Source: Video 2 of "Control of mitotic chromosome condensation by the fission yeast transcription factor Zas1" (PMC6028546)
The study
The authors screen temperature-sensitive mutants of the fission yeast Schizosaccharomyces pombe by live-cell microscopy for changes in how chromosomes condense in mitosis, and study the zas1 gene, which encodes a zinc-finger protein.

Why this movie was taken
It is part of the basic description of the Zas1 protein. Two tandem copies of the red fluorescent protein Tomato (tdTomato) were fused to the end of the zas1 gene at its own place in the genome, so the signal shows where Zas1 is. One field of many living cells is shown in greyscale, as a single panel; no second marker (DNA or cell outline) is apparent in the frames supplied. The related still figure was imaged at 25°C; the temperature, and whether frames are projections or single planes, are not stated for this movie. The printed clock runs from 0 to 98 min over 99 frames, so about 1 min apart. Scale bar 10 µm.

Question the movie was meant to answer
Where in the cell is Zas1 found, and does its location or amount change as cells grow and divide?

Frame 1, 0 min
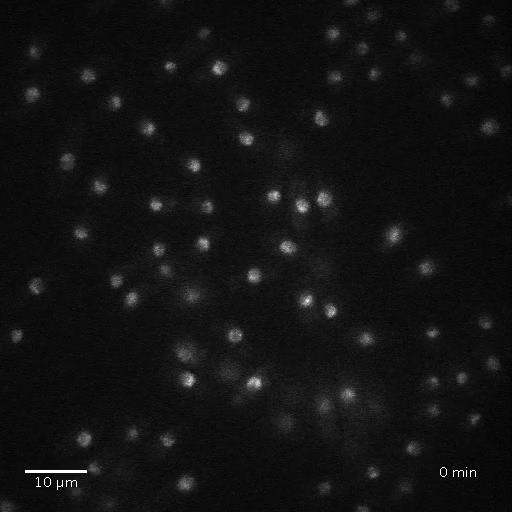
Each fission yeast cell is a rod about 7-14 µm long with one nucleus holding three chromosomes. It grows at its tips, spends most of its cycle in G2, and then divides by closed mitosis: the nuclear envelope stays largely intact while the spindle inside it pulls the condensed chromosomes apart. A nuclear protein therefore need not spill into the cytoplasm at division, so any loss or release of Zas1 would point to regulated export, degradation or detachment from chromatin. Zas1's zinc fingers suggest that it binds DNA, and because the tagged gene sits at its own locus, tdTomato should report roughly native levels.

At the start, Zas1 is concentrated in nuclei. Nearly every signal is a compact body about 2-3 µm across, the size of a fission yeast nucleus, while the surrounding cytoplasm is almost dark. Within several nuclei Zas1 is uneven, with brighter patches and sometimes a dimmer notch, which is probably the nucleolus, though no marker confirms it. Most cells are probably in interphase, and some of the smaller neighbouring nuclei could be recent sisters, but without cell outlines one frame cannot show this. Nuclei differ in brightness, but blurred ones lie out of focus, so this is not yet evidence of cell-cycle differences in Zas1 amount.

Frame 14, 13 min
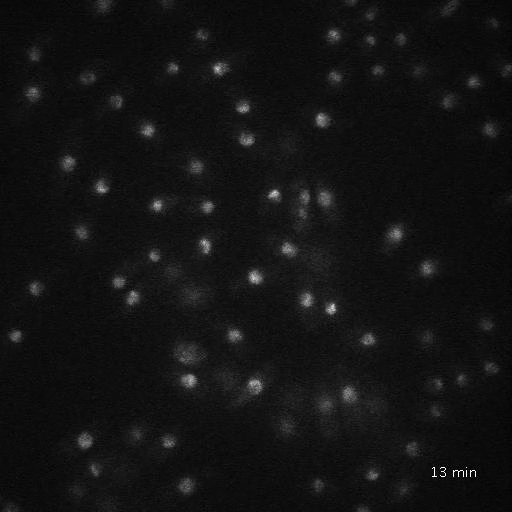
One cell near the centre of the field has entered anaphase, and its nucleus keeps Zas1 while dividing. The nucleus is still compact at 6 min, lengthens by about 9 min, is a thin bar nearly 4 µm long at 11 min, and by 13 min has become two unequal bodies about 2.5-3 µm apart. Stretching of a single body along one axis fits spindle elongation in closed mitosis better than two overlapping nuclei drifting apart. A second, dimmer nucleus cut by the upper edge of the field starts the same change from about 11 min and is a Zas1-filled bar almost 4 µm long at 13 min.

In the central cell each body is dimmer than the parent nucleus, as expected if Zas1 is shared between daughters. The signal summed over the whole cell stays at the level before anaphase, and the surrounding cytoplasm does not brighten. Wholesale export or destruction by this stage is therefore unlikely, and any partial loss would have to be small. Without a DNA marker, Zas1 could be riding on the chromosomes or simply enclosed by the nuclear envelope.

Most other nuclei hold Zas1 much as before, consistent with long interphase; those that blur or fade probably shifted in focus.

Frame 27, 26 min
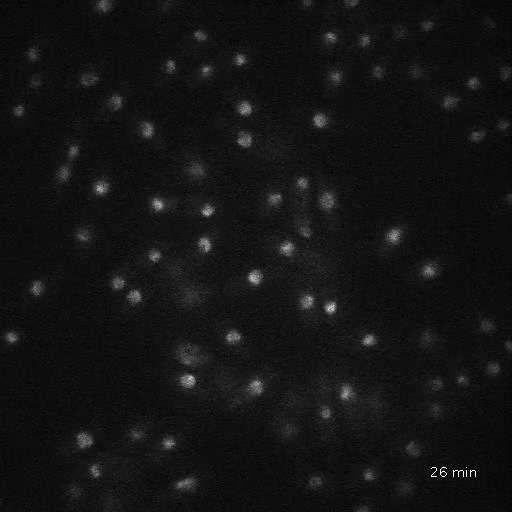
Several cells now pass through anaphase, and each hands Zas1 to both daughter nuclei. In the central cell, the daughters move from about 2.5-3 µm to 6.5 µm apart by 17 min and about 8 µm by 20-21 min, then hold that spacing. This fast separation followed by a plateau fits spindle elongation (anaphase B) driving nuclei toward opposite cell ends. The nucleus at the upper edge also splits, by about 17 min. At least four more nuclei stretch from about 20-23 min and split, reaching roughly 4-6 µm separation by 26 min, and another is just stretching into a bar.

Zas1 stays concentrated in the paired bodies with little signal between most of them. That fits binding to segregating chromatin, but enclosure by the nuclear envelope fits about as well, because the membrane bridge between daughters is too thin to hold much visible soluble protein. A faint rod-shaped haze surrounds the central pair, possibly cytoplasmic Zas1 or autofluorescence; it was already there around the undivided nucleus, so it does not show release at division. The dimmer lower daughter may simply be out of focus.

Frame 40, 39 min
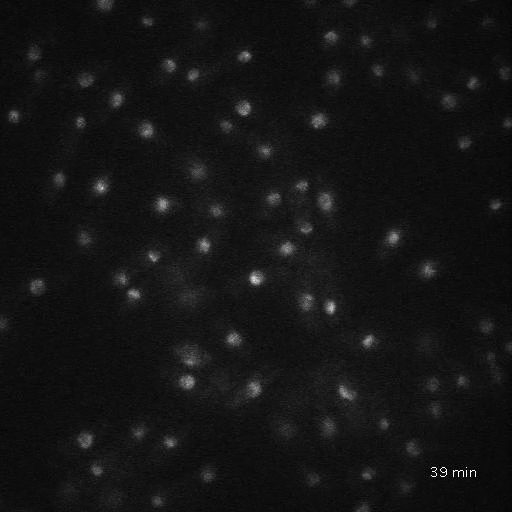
Anaphase spindles keep driving Zas1-filled nuclei apart, and no division shows a stage when nuclear Zas1 disappears. In the upper centre, a nucleus that is still compact at 30 min stretches into a diagonal bar by 32-33 min, is two bodies about 4 µm apart at 35 min, and reaches 7-8 µm by 39 min. Its close neighbour stays single and bright, so the dimmer daughters probably reflect partitioning, perhaps with some focus change, rather than general bleaching. At the right edge another nucleus becomes a bar at 37-38 min and splits at 39 min.

The already-split pair at upper left separates from about 4 µm at 26 min to 9.5 µm at 32 and nearly 11 µm at 35, roughly 1 µm per minute, then stops. The bar seen at 26 min near the bottom becomes daughters 9 µm apart by 37 min. Three earlier pairs reach 9-10 µm near 33 min and then two of them draw back to about 8 µm by 39, as expected when the spindle disassembles and nuclei retract from the cell ends (PMC5993333).

A very faint trail may link the upper-left pair at about 32 min, possibly nucleoplasmic Zas1 in the membrane bridge. Most undivided nuclei keep their Zas1 unchanged.

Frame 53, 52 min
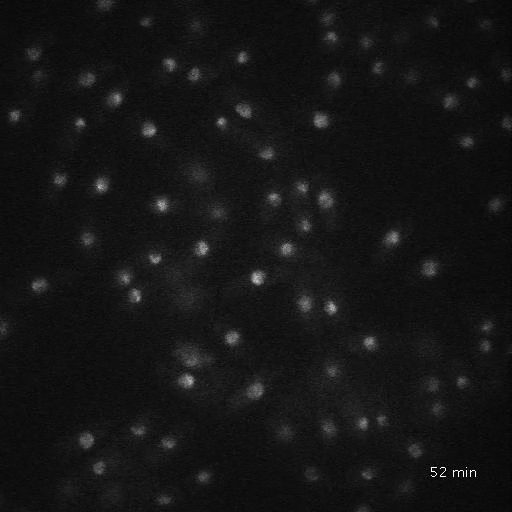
Another cell completes the same anaphase program, carrying Zas1 into both daughters. Right of the lower centre, its nucleus is just lengthening at 39 min, is a stretched bar about 4 µm long at 41 min and two bodies about 3.5 µm apart at 43 min. They reach roughly 6 µm at 46 min, 9 µm at 50 min and nearly 10 µm at 52, when they slow. The average is again close to 1 µm per minute, as expected when sliding spindle microtubules push the poles apart. The upper-centre pair finishes its own separation at 9-10 µm by 43 min, and a nucleus beside it begins to lengthen at 52 min.

Zas1 stays concentrated in both bodies, with no obvious signal left between them. They look equally dim at 43 min, but later the lower is compact and bright and the upper faint and diffuse. A spindle tilted out of the focal plane explains this better than unequal inheritance. The lower daughter's brightening could also include Zas1 re-accumulating as the nucleus re-forms, which focus changes prevent me from testing.

Most other nuclei, including earlier daughters, retain Zas1, so its nuclear residence appears continuous from division into the next cycle.

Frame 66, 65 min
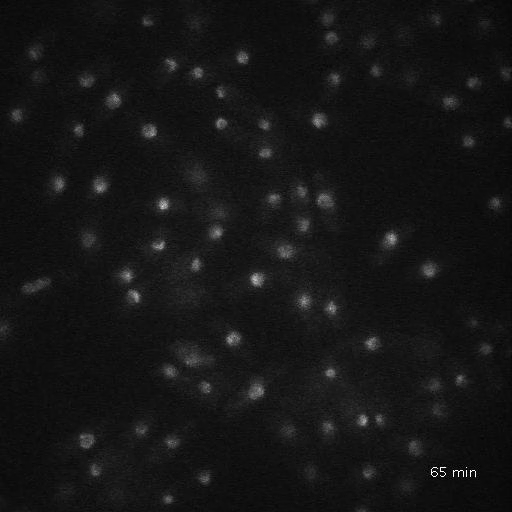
One anaphase reaches full separation, two more are well under way and two others begin, and each nucleus keeps its Zas1. The upper-centre nucleus lengthens by 54 min, and its daughters are about 9 µm apart by 65 min. The central and lower-left nuclei start later: both are bars by 61 min, split by 63 min and are about 6 µm apart at 65 min. The far-left nucleus, still compact at 61 min, is now a bar about 5 µm long. At the right edge a faint nucleus broadens into a bar by 62-63 min and then splits, one daughter drifting out of focus.

The later dividers add something about early mitosis. In other fission yeast imaged at 25-28°C, prophase and metaphase with anaphase A together take about 12-15 min before the spindle elongates (PMC5993333), and these nuclei stay bright throughout the equivalent period. Zas1 is therefore probably present in the nucleus while chromosomes condense, though without a DNA marker I cannot time it or show chromatin binding.

Zas1 fills each bar before dimming in the middle. Trailing chromosome arms or nucleoplasm in the narrowing nucleus would both produce that. Daughters are smaller and dimmer than their parents, consistent with partitioning.

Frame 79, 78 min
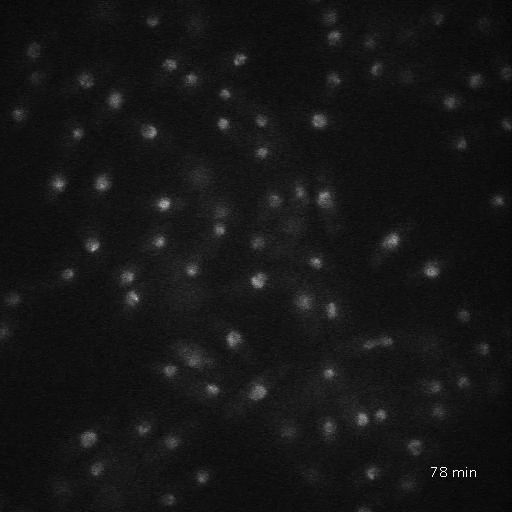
Four divisions reach full separation and another begins, again without any stage at which Zas1 leaves the dividing nucleus. The central and lower-left pairs stop at about 8 and 9.5 µm by 70-72 min. The far-left bar has split by 67 min; its daughters are about 5 µm apart at 68, 10 µm at 72 and 11 µm at 75, then draw back slightly. The nucleus just above centre, compact until about 65 min, is stretched by 67, and its daughters move from 6 µm at 72 min to 10 µm by 78, close to the usual 0.9 µm per minute. At lower right, a nucleus compact until 74 min narrows by 76 and is now two lobes joined by a Zas1-filled neck, compatible with either trailing chromatin or enclosed nucleoplasm.

The lower daughter of the first central division changes between 74 and 75 min from a sharp body to a broad, faint patch. So abrupt a blur suggests that its cell tipped out of focus; Zas1 loss is less likely but not excluded. Cell separation may be the cause: this cell is about an hour past anaphase, and two pairs about 55 min past theirs step apart by 1 µm or more between 74 and 78 min. Most other nuclei retain Zas1.

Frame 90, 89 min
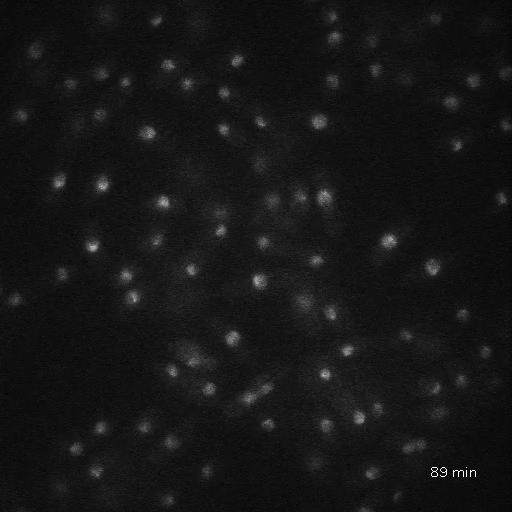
Five more nuclei enter anaphase and the pair begun at 78 min finishes separating, all still loaded with Zas1. In that pair, at lower right, spindle elongation moves the daughters from about 4.5 µm apart at 80 min to 10 µm at 89, averaging only 0.6 µm per minute, without a clear plateau yet.

Two neighbours at upper left stretch into bars by 84-85 min, as does a nucleus at lower left. All three become paired bodies 5-7 µm apart by 89 min. The lower-centre nucleus lengthens clearly by 87 min, and another at lower right turns bilobed by 89.

Three of these five nuclei ranked in the brightest quarter of the field beforehand, while their daughters are smaller and dimmer. Zas1 must therefore build up again at some point before the next division. It does not do so soon: daughters followed for up to an hour after anaphase show no consistent rise, although focus changes, and bleaching that offsets new synthesis, could hide a slow one.

A blurred nucleus below the lower-centre division spreads and fades, and a small sharp body appears beside it by 86-87 min. It may be moving into focus, or be one daughter of a division tilted out of the focal plane.

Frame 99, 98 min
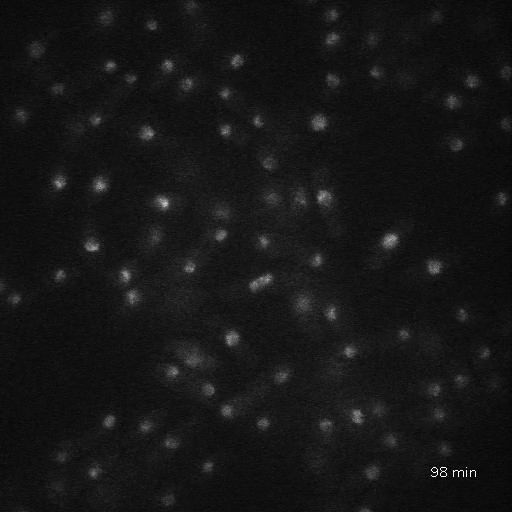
The five anaphases under way at 89 min approach or reach full nuclear separation, and a sixth cell enters anaphase with its nuclear Zas1 intact. In the lower-centre cell, spindle elongation draws the nucleus into a continuous Zas1-filled bar at 90 min. Its daughters are about 6 µm apart at 92 min and 9 µm at 95, then slow a little to reach nearly 11 µm by 98. The upper-left, lower-left and lower-right pairs also end about 9-10 µm apart, while the pair that began at 78 min peaks near 10.5 µm at 91 and draws back to about 9.5. The bright central nucleus, compact until 96 min, is oval at 97 and a bilobed bar between 4 and 5 µm long at 98.

A faint haze lies between the lower-centre daughters, but it already surrounded the bar at 89 min, so it gives no clear evidence of release.

Across these divisions, Zas1 stays nuclear and is partitioned between daughters, without visible mitotic clearance: the signal summed over each dividing cell stays within about 20% of its level before anaphase. Whether Zas1 stays on condensed chromosomes or is simply retained by the closed nuclear envelope would need a DNA marker; its build-up before the next division needs longer tracking.

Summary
Fission yeast divides by closed mitosis: the spindle elongates inside a largely intact nuclear envelope, so each nucleus stretches, narrows and splits. Zas1-tdTomato was concentrated in nuclei from 0 to 98 min, with almost dark cytoplasm. At least 23 nuclei entered anaphase, unsynchronised, and each kept Zas1 throughout nuclear division.

The first clear anaphase ran from about 9 min (stretched nucleus) to 20-21 min (daughters about 8 µm apart). Others followed in clusters near 20-26, 54-66 and 83-89 min, and one nucleus was still a bilobed bar at 98 min. Daughters separated at about 0.9 µm per minute and stopped at 8-11 µm, as expected for anaphase B; a published 25°C value for maximal separation is 11.5 µm (PMC5993333).

Zas1 was shared between both daughter nuclei, which were smaller and usually dimmer than their parent but together held about as much. Pre-mitotic nuclei stayed bright until they stretched, so Zas1 is probably present during chromosome condensation. Most undivided nuclei kept their Zas1, apart from changes that focus could explain.

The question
The movie clearly answers where Zas1 is: in the nucleus, in interphase and through anaphase. The best evidence is the 0 min field, the Zas1-filled bilobed nuclei at 78 and 98 min, and the separated daughters at 26, 52 and 98 min. No division shows clearance into the cytoplasm.

It answers the question of amount in part. Summed over each of 16 dividing cells, the signal during and after anaphase stays within about 20% of its earlier level, so Zas1 is partitioned rather than destroyed. Daughters show no consistent rise over the next hour, and undivided nuclei hold a median level close to their start. Recovery must come before the next division, but no cell was followed that far, and focus shifts or bleaching balanced by synthesis could hide slow changes.

It does not show whether Zas1 stays on condensed chromosomes or is simply enclosed in the nucleus. In the paper's Video 1, the diffuse nuclear signal around two marked spots fills stretching nuclei in much the same way, so nuclear retention alone is not evidence of chromatin binding.

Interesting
1. Daughter nuclei draw back together after anaphase, and some pairs later step apart. Many pairs peak at 9-11 µm and fall to 7-9 µm; the central pair goes from about 8 µm at 21 min to 5-6 µm by 60. Retraction at spindle disassembly is known (PMC5993333), and cytoplasmic microtubules probably re-centre each nucleus. About 55 min after anaphase begins, two pairs jump apart by more than 1 µm within a few minutes and others widen more gradually, probably at cell separation; published 25°C cytokinesis times add up to a similar delay (PMC12132425). I am fairly sure of the movements, less of the causes. Test with a tubulin marker and cell outlines.

2. Zas1 is uneven within nuclei, with dim notches that persist in some for many minutes. It may be excluded from the nucleolus or enriched at some chromatin. Moderate confidence. Test with nucleolar and histone markers, plus ChIP-seq.

3. Larger nuclei often look brighter before dividing; three of the five that divided at 83-89 min were in the brightest quarter of the field. Total Zas1 may scale with nuclear growth at steady concentration, yet young daughters did not brighten within an hour. Low confidence, because focus varies and tdTomato maturation could delay apparent recovery. Test by summing Zas1 through z-stacks over whole cycles, with a nuclear-envelope marker for volume.

